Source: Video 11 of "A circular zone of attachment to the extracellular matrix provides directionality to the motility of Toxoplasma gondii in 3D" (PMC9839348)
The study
The authors film Toxoplasma gondii tachyzoites inside 3D extracellular matrix gels (Matrigel or fibrin). They map the forces the parasites exert on the gel and examine body shape and path in wild-type parasites and in parasites lacking proteins linked to motility.

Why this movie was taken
TgMyoA is a class XIV myosin thought to be central to force production in parasite motility. This movie shows a TgMyoA knockout parasite, for comparison with wild type and with a knockout of the surface adhesin TgMIC2. It is brightfield with no fluorescent marker, so light and dark edges are optical contrast. The matrix is Matrigel according to the matching figure. Layout: one small cropped panel on a black background. According to the methods, brightfield stacks had 21 planes 1 µm apart, taken about every 0.84 s. The printed clock (h:min:s) runs from 0:00:52.088 to 0:01:17.292. Many frames in the file are repeats. Scale bar 5 µm.

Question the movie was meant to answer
How does a parasite without TgMyoA move in a 3D matrix, and what does its body shape do over time?

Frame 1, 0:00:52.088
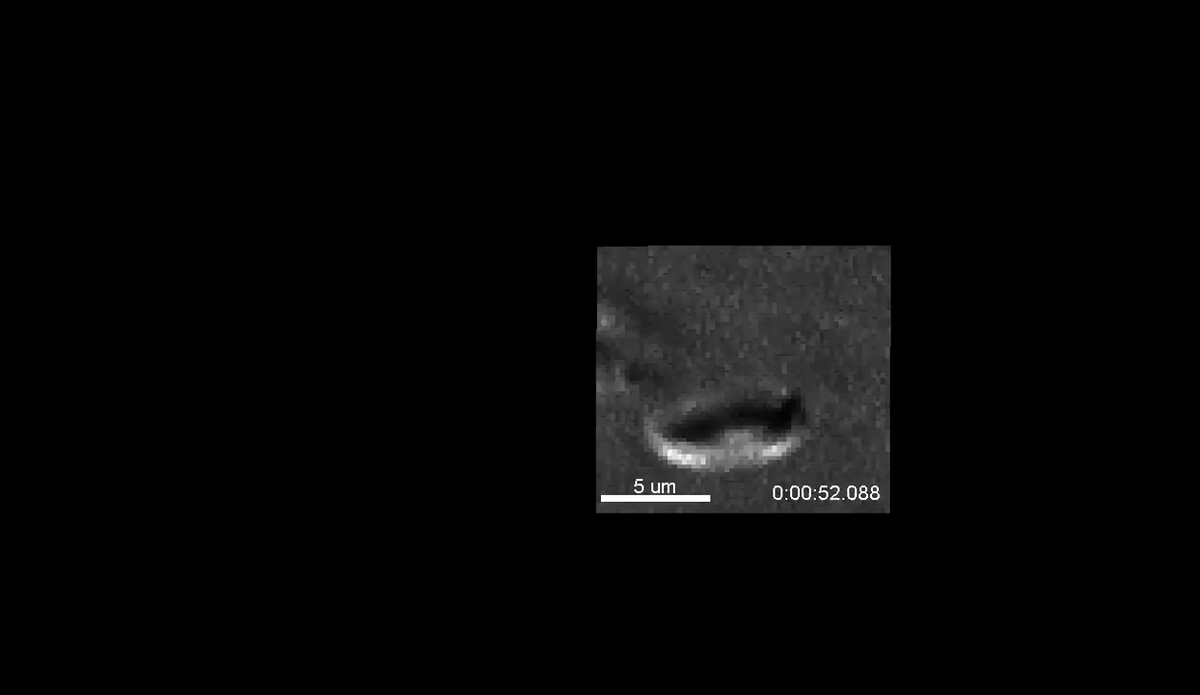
A single *Toxoplasma* tachyzoite lies embedded in Matrigel, apparently at its usual resting length and curvature: it is a crescent about 7 µm long, convex along one side. That shape comes from its cortex, where 22 subpellicular microtubules spiral back from the apical end beneath the flattened sacs of the inner membrane complex. In wild-type parasites, MyoA is anchored to that complex and drives short actin filaments rearward in the narrow space under the plasma membrane. Connector proteins are thought to link the actin to adhesins such as MIC2, secreted from apical micronemes, so that pulling on bound matrix carries the cell forward, typically along a corkscrew path in 3D gels.

This parasite lacks MyoA, so the movie asks what movement remains, perhaps powered by other myosins such as MyoC or by actin turnover, and whether the body bends or narrows as it moves through the gel.

The cell outline shows as paired bright and dark edges from optical contrast, with no sharp local constriction evident. The slight paling at mid-body could be internal structure or focus. Nothing here identifies the apical end, and one frame cannot tell whether the parasite is paused or already moving.

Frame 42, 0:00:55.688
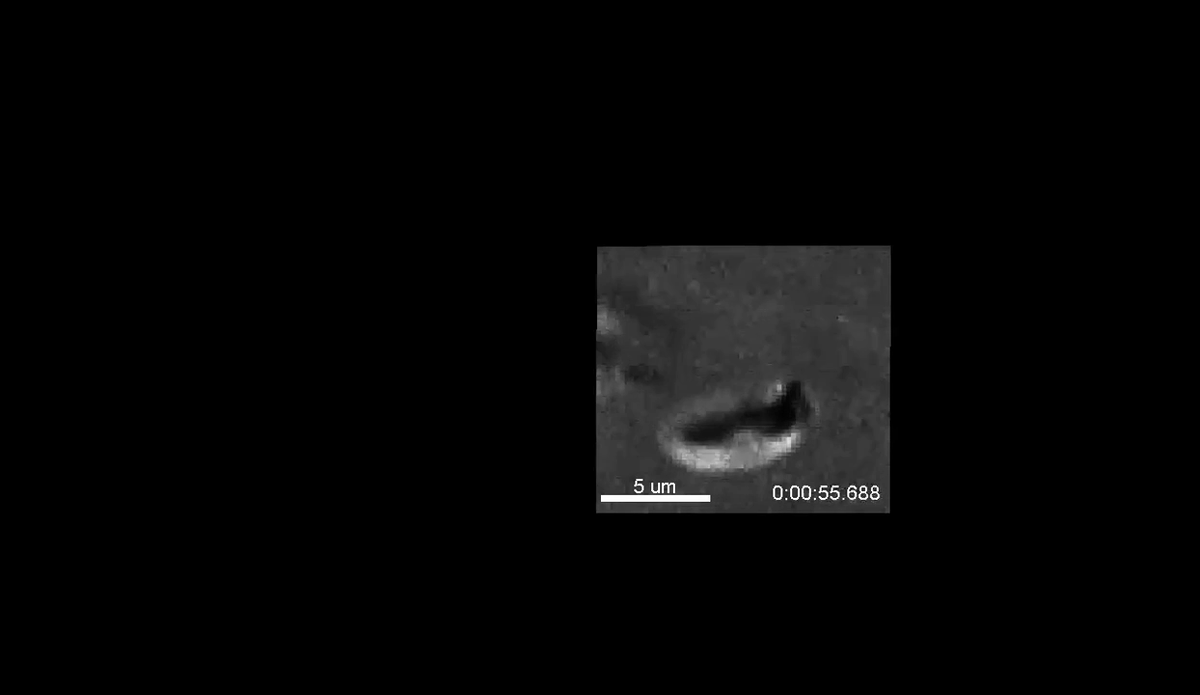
The MyoA-lacking parasite is moving slowly, so some motile force survives without this myosin. Over 3.6 s the rear slides forward along the body by about 0.7–0.8 µm and the front tip advances about 0.6 µm toward the concave side, roughly 0.2 µm/s, while nearby features in the gel do not move, which rules out simple drift. Wild-type tachyzoites in Matrigel average about 0.6 µm/s along their path (PMC3906025), roughly three times faster. The two ends move in different directions: the leading end, probably apical, is already turning, so the body's curve sharpens while the rear follows. Bending and advance together would fit the start of a corkscrew turn, but rotation or a tilt through the focal planes could also make the end look more hooked.

MyoC pulling on actin is one plausible source of the remaining force; the movie cannot identify the motor. The pale mid-body region shifts less than the rear, perhaps because the cell is sliding past a fixed site in the matrix, but the difference is close to the resolution limit and no clear constriction is visible.

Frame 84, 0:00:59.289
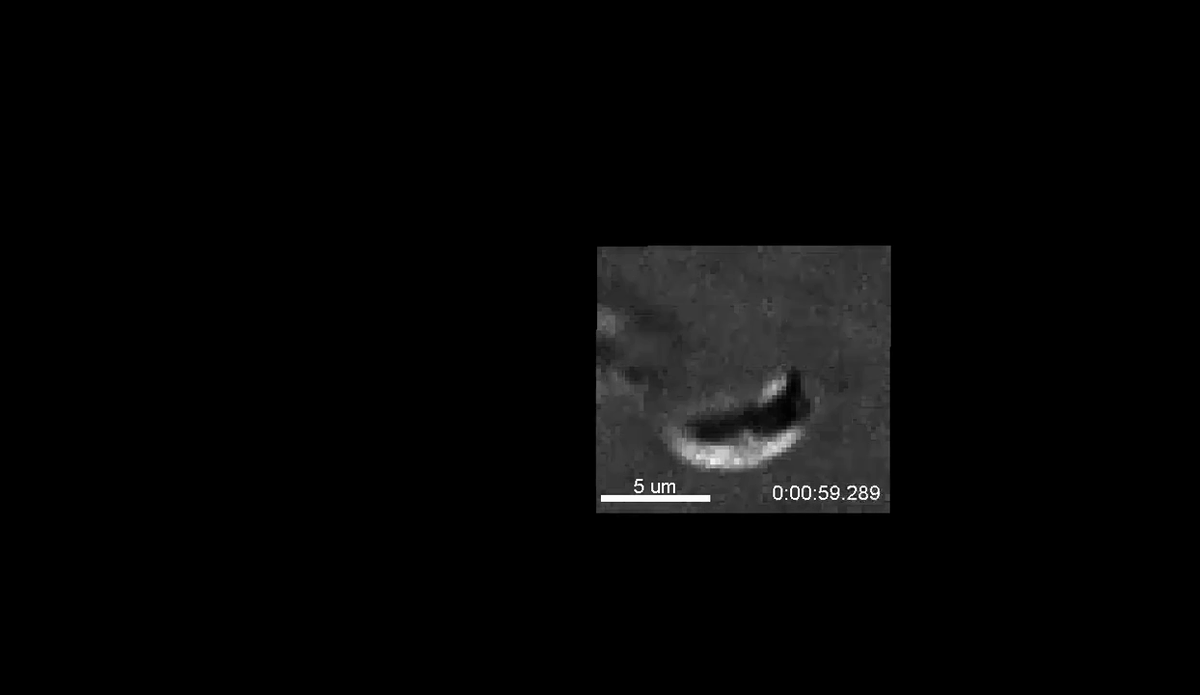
The MyoA-lacking parasite keeps creeping forward, and its body now appears to slide along its own arc. The leading tip advances about 0.5 µm nearly along its own axis in 3.6 s and the rear follows by about 0.4 µm, while the outside of the bend hardly moves sideways. Each part of the cell thus seems to enter the curve made by the part ahead, as expected if traction acts along the body rather than the tip simply flexing.

The advance comes in small steps at about the same speed as before, with no burst, so the remaining force is weak but sustained; this fits reduced motor output without revealing which motor supplies it. The convex side keeps its orientation, so no large roll is evident, and a corkscrew turn remains unproven.

The pale mid-body region moves forward with the cell and becomes less distinct, which weakens my earlier suggestion of a fixed site in the matrix. No constriction is visible.

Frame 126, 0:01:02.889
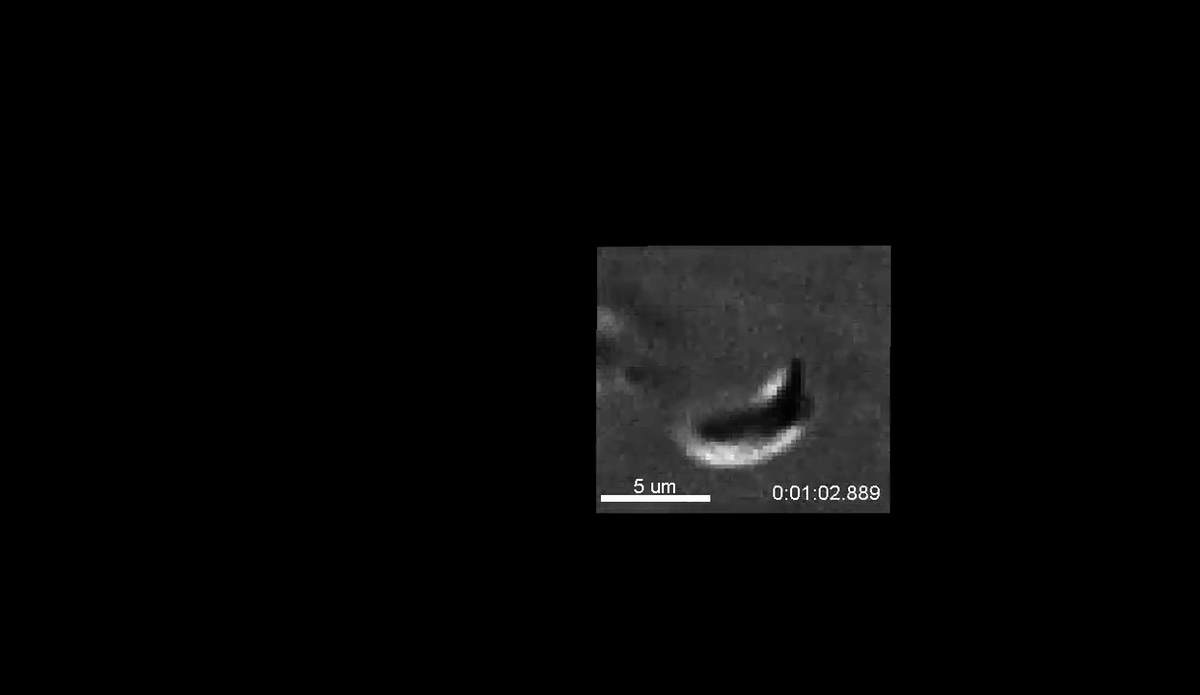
The MyoA-lacking parasite continues its slow, sustained glide, passing its body around a bend that stays nearly fixed in the gel. The leading tip advances about 0.45 µm in 3.6 s and the rear follows by a similar distance, so speed holds near 0.13 µm/s and the cell is not just stretching. The outside of the bend barely moves, while the segment ahead of it grows longer, so more of the body has turned through that point. Traction against adhesins held by the matrix, with the flexible cortex following the path, would probably produce this; the gel could also be guiding the turn.

The bend is tighter, but no paired indentation marks a constriction, and the slim front may be ordinary apical taper. The mid-body notch has smoothed out, perhaps from slight roll or focus change, so it gives no evidence of a lasting attachment. The small steps I noted earlier probably reflect the 0.84 s sampling rather than bursts of motor activity.

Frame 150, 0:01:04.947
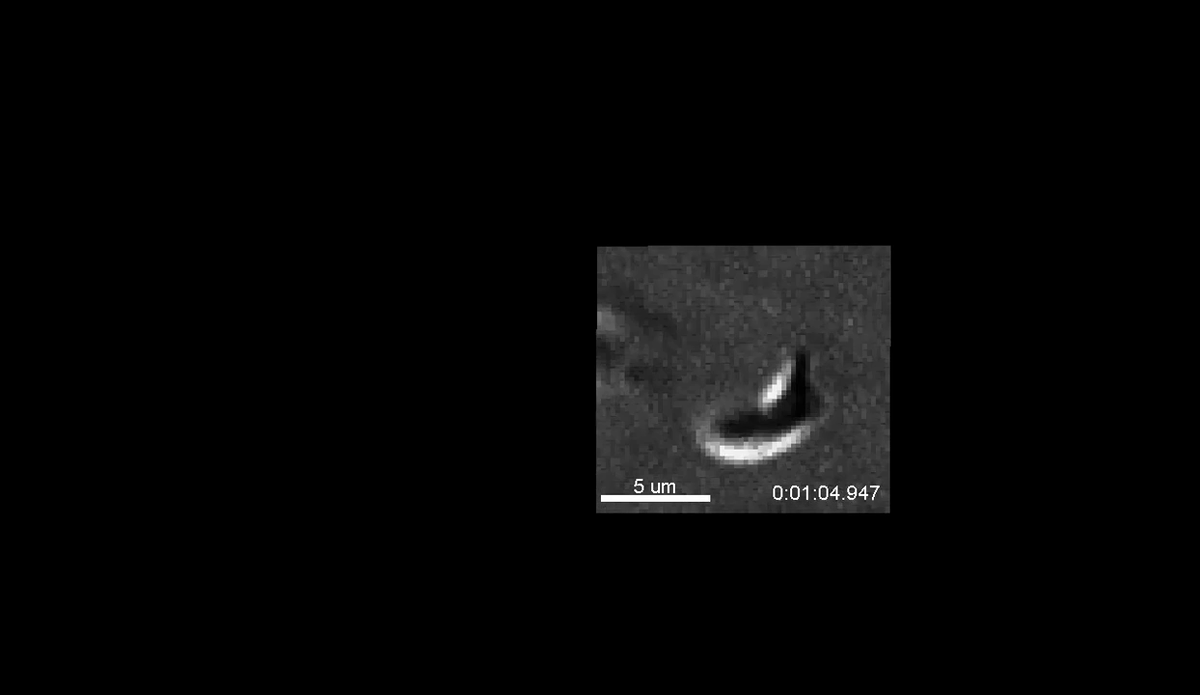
The MyoA-lacking parasite has sped up, and its rear is now catching up with the front. The rear advances about 0.8–1 µm in 2.1 s, roughly 0.4–0.5 µm/s or about three times the earlier pace, with a large part of that arriving in the last step. The tip moves only about 0.5 µm, while the gel features stay put. The residual motor system can therefore produce brief faster movement, which corrects my earlier picture of steady slow output.

Because the rear travels further than the tip, the cell looks shorter and more sharply bent. Probably the front is turning out of the imaging plane as the rear is drawn into the curve; real compression against resisting matrix is another possibility. The outside of the bend also shifts outward by about 0.4 µm, so the bend is no longer fixed in the gel.

A sharper inward notch appears on the concave side at the bend. With no matching indentation opposite, it could be a fold or roll rather than a constriction.

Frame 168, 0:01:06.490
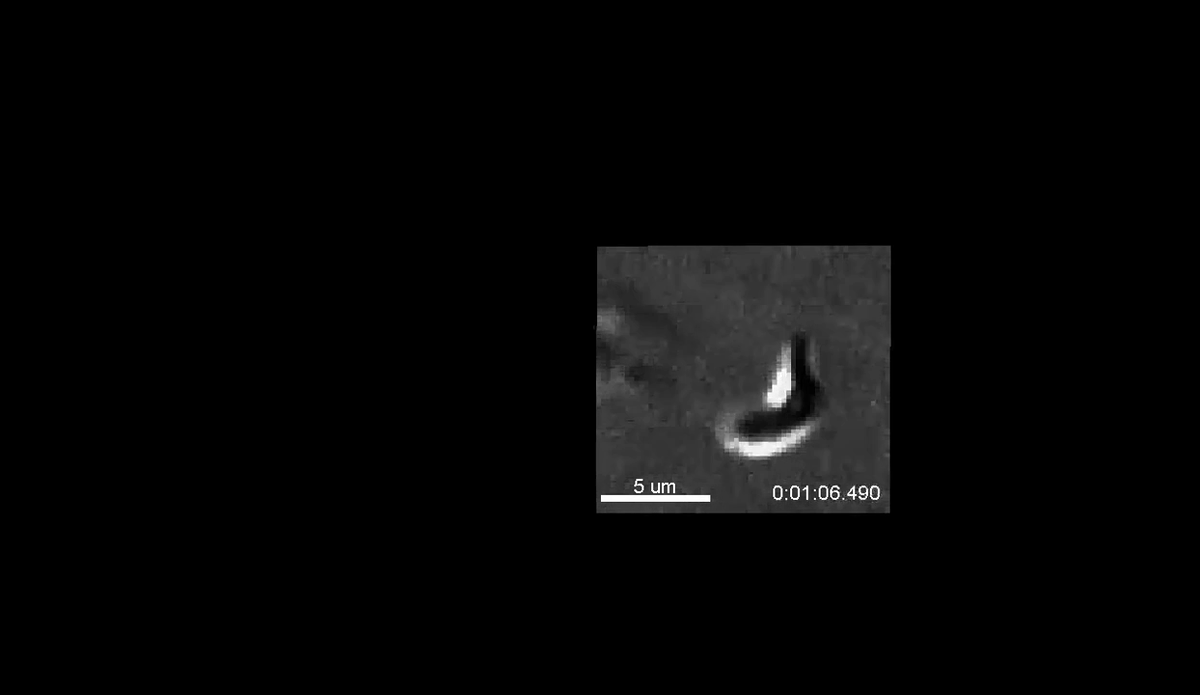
The MyoA-lacking parasite keeps up the faster pace, led by its rear. The rear advances almost 1 µm in 1.5 s, about 0.6 µm/s, while the tip gains about 0.6–0.7 µm, roughly 0.4 µm/s; nearby gel features stay still. The rear is therefore still gaining on the tip and the outline covers less area. Tilt or roll of the front would do this, as would some real shortening; the projection cannot separate them.

The body feeds around a sharp, nearly right-angled bend: the front arm lengthens as the rear arm shortens. The bend's outer edge and the notch inside it move far less than the rear, only about 0.2–0.4 µm, so the outward shift I noted last time has slowed. A notch that nearly stays put while the body slides past is more likely tied to a site in the matrix than to a fold carried by the cell. Probably the gel or adhesins bound there set the turning point, and the flexible cortex deforms as each segment passes.

A slim front now meets a broader shoulder at the bend, suggesting a squeeze, but no indentation appears on the outer side opposite the notch, and apical taper or roll could look similar.

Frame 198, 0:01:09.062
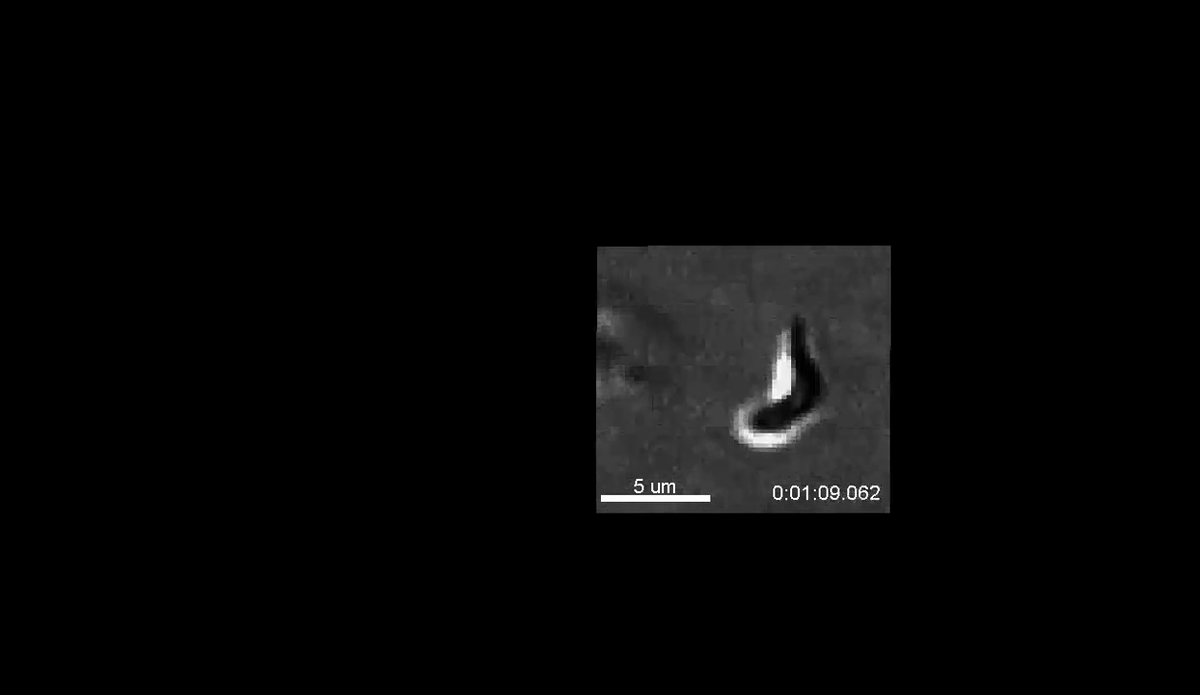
The MyoA-lacking parasite continues gliding but less fast, with tip and rear each advancing about 0.7–0.8 µm in 2.6 s (roughly 0.3 µm/s). The pace dips, then picks up at the end, so movement comes unevenly rather than as one sustained burst. Wild-type parasites in Matrigel also speed up and slow down along their path (PMC3906025), so the unevenness need not come from losing MyoA. Because both ends now move together, the body shows no further shortening.

The front arm keeps lengthening as the blunt rear is drawn toward the bend. The bend's outer edge still barely moves sideways, but the notch inside it creeps forward by about 0.3–0.4 µm, less than the body does. That still fits matrix-guided turning, though the contact is probably yielding or slipping rather than rigid.

The taper behind the tip travels forward with it, so the slim front is more likely the cell's own apical taper than a part squeezed by the gel. The broad part at the bend keeps its width and place as the body feeds through. No opposed indentations mark a constriction.

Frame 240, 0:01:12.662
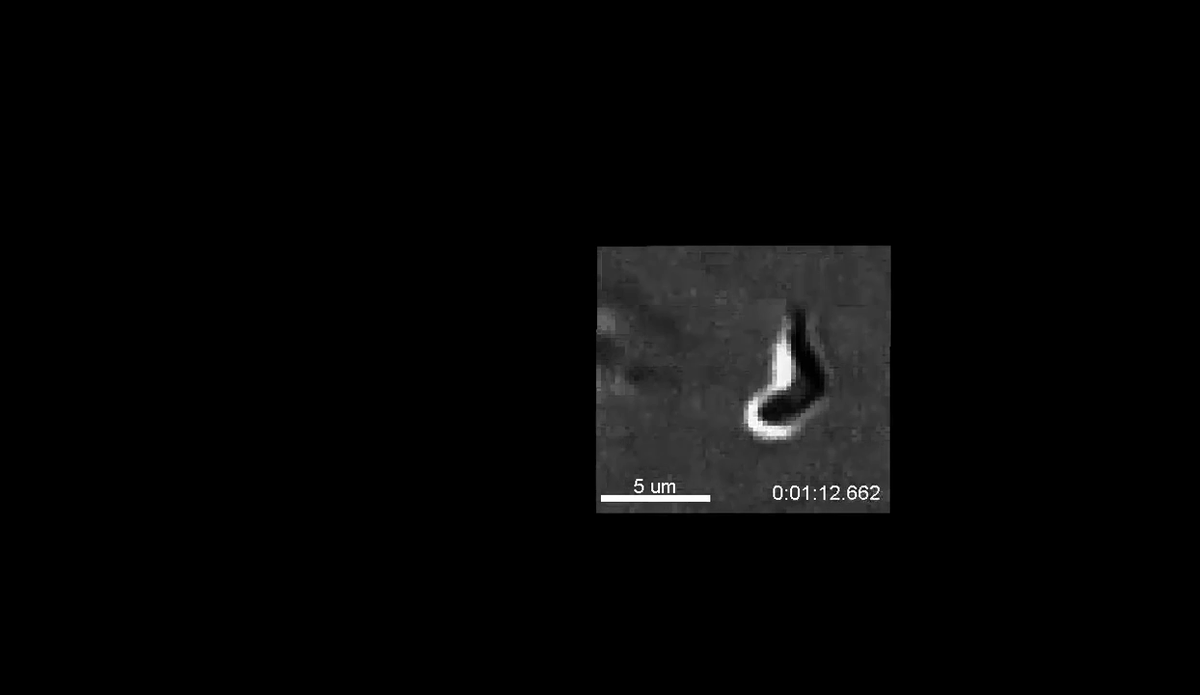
The MyoA-lacking parasite slows almost to a stop after one last advance. The rear is drawn about 0.65 µm toward the bend and the tip gains about 0.4 µm in 3.6 s, but nearly all of this comes in the first 1.5 s; then the tip holds still and the rear makes only slight shifts. Wild-type parasites in Matrigel also slow where their path curves most and sometimes pause there (PMC3906025), so a stall at a tight bend is not by itself a sign of the missing motor.

The rear gains perhaps 0.2 µm on the tip, close to the resolution limit, so there is little sign that the body is being compressed behind a blocked front. Fewer engaged adhesins, weaker actin-based traction or the effort of drawing the broad rear around the turn could each explain the stall.

The outside of the bend still stays nearly in place, while the inner notch moves forward about 0.4 µm, as far as the tip. That weakens my suggestion that the notch marks a fixed matrix site; a changing fold in the body fits better, though a yielding contact remains possible. No opposed constriction appears.

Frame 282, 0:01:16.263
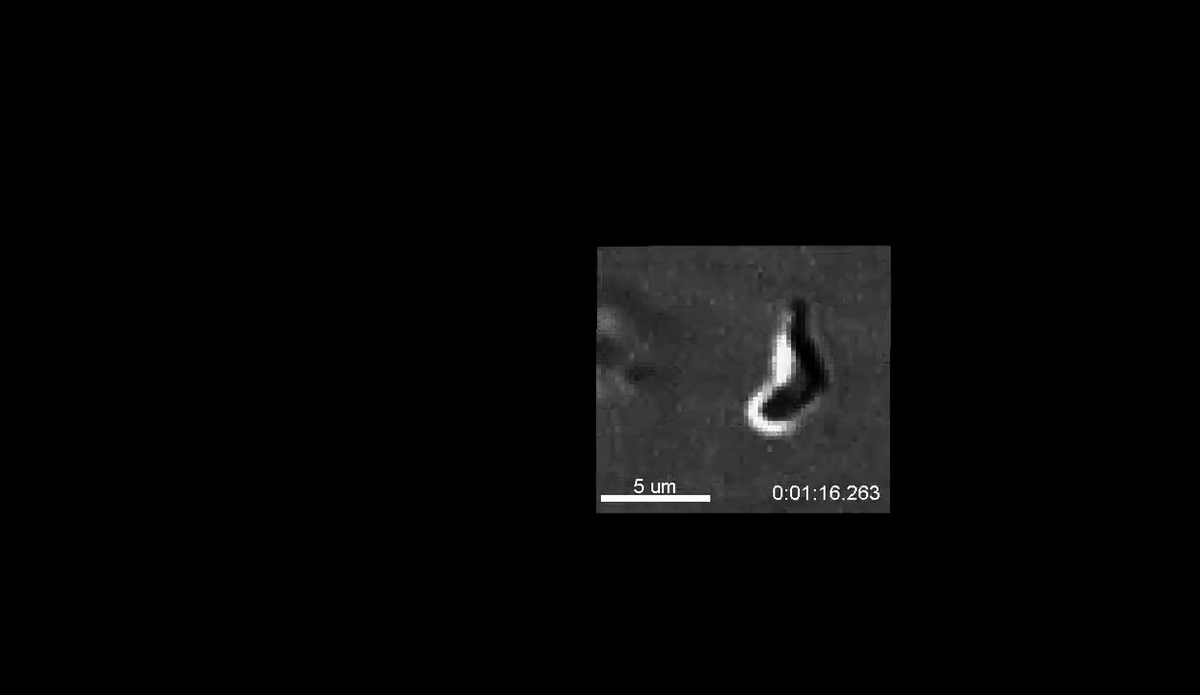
The MyoA-lacking parasite leaves its near-stall and creeps forward again, so the residual motility was paused, not lost. The tip advances about 0.35–0.4 µm over 3.6 s (roughly 0.1 µm/s, below its slowest earlier pace) and the rear edges up by about 0.2 µm. Both gains come in steps near the resolution limit, with most of a second of near-stillness between them, and the movie does not show which end leads.

The tip gains on the rear by at most about 0.2 µm, much the same as it lost in the last interval, so the body's length along the bend is essentially holding and lasting compression is unlikely. Intermittent adhesin engagement or weak pulling on actin, perhaps by MyoC, would give this stop-and-go output; a small tilt could account for the mismatch between the ends.

The bend's outer edge stays nearly in place, while the inner notch advances about 0.3 µm with the body and looks slightly more open. This further favours a changing body fold over a fixed matrix site. No opposed constriction appears, and the outline shows no clear corkscrew turn.

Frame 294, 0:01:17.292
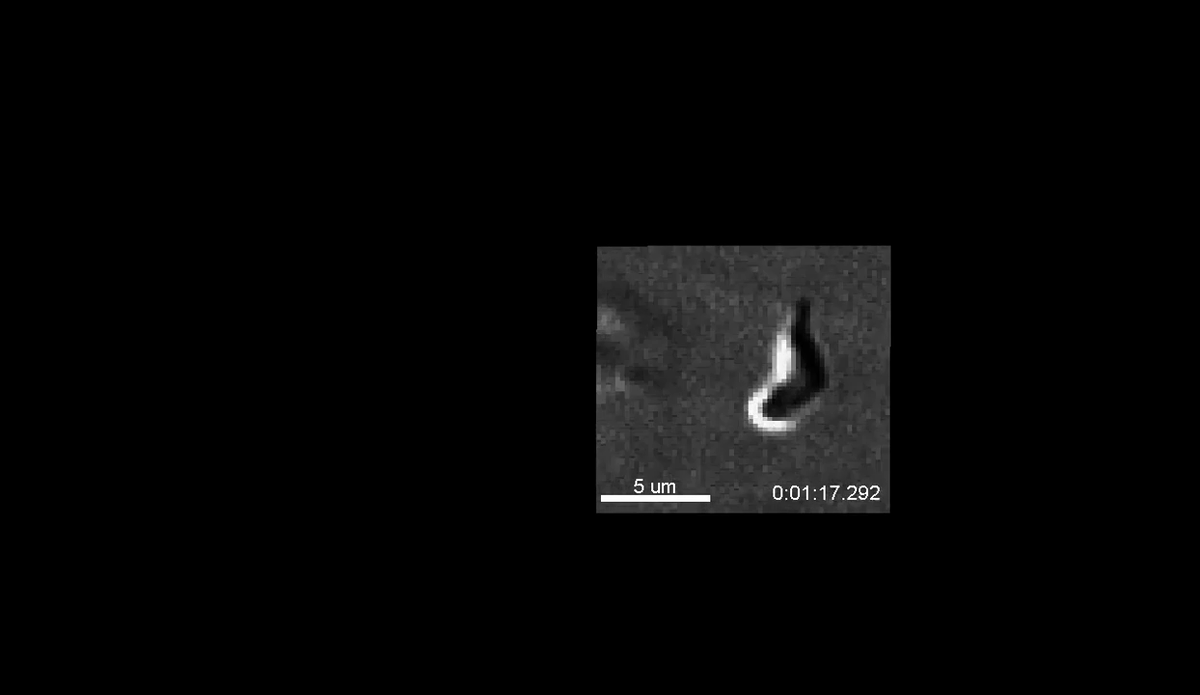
The MyoA-lacking parasite barely advances over this last second, but its front end begins to swing. The tip shifts about 0.2 µm toward the convex side in two small steps, with perhaps 0.1 µm of forward gain. The rear draws in by about 0.1 µm at most, and the bend's outer edge holds. The front now curves slightly opposite to the main bend, giving a shallow S. Probably the apical end is redirecting as it probes the gel, or the body is starting to roll, as a corkscrew turn would require; a small tilt could look the same, and the shift is near the resolution limit.

Across the movie, this parasite glides at roughly 0.1–0.4 µm/s, with a short spell when its rear reaches about 0.7 µm/s and a near-stall later. It feeds its body around a tight bend that drifts only about a third as far as the ends travel. Productive movement therefore survives without MyoA, at a low average pace. No clear constriction or full corkscrew turn appears, although one projected outline of one cell cannot exclude either.

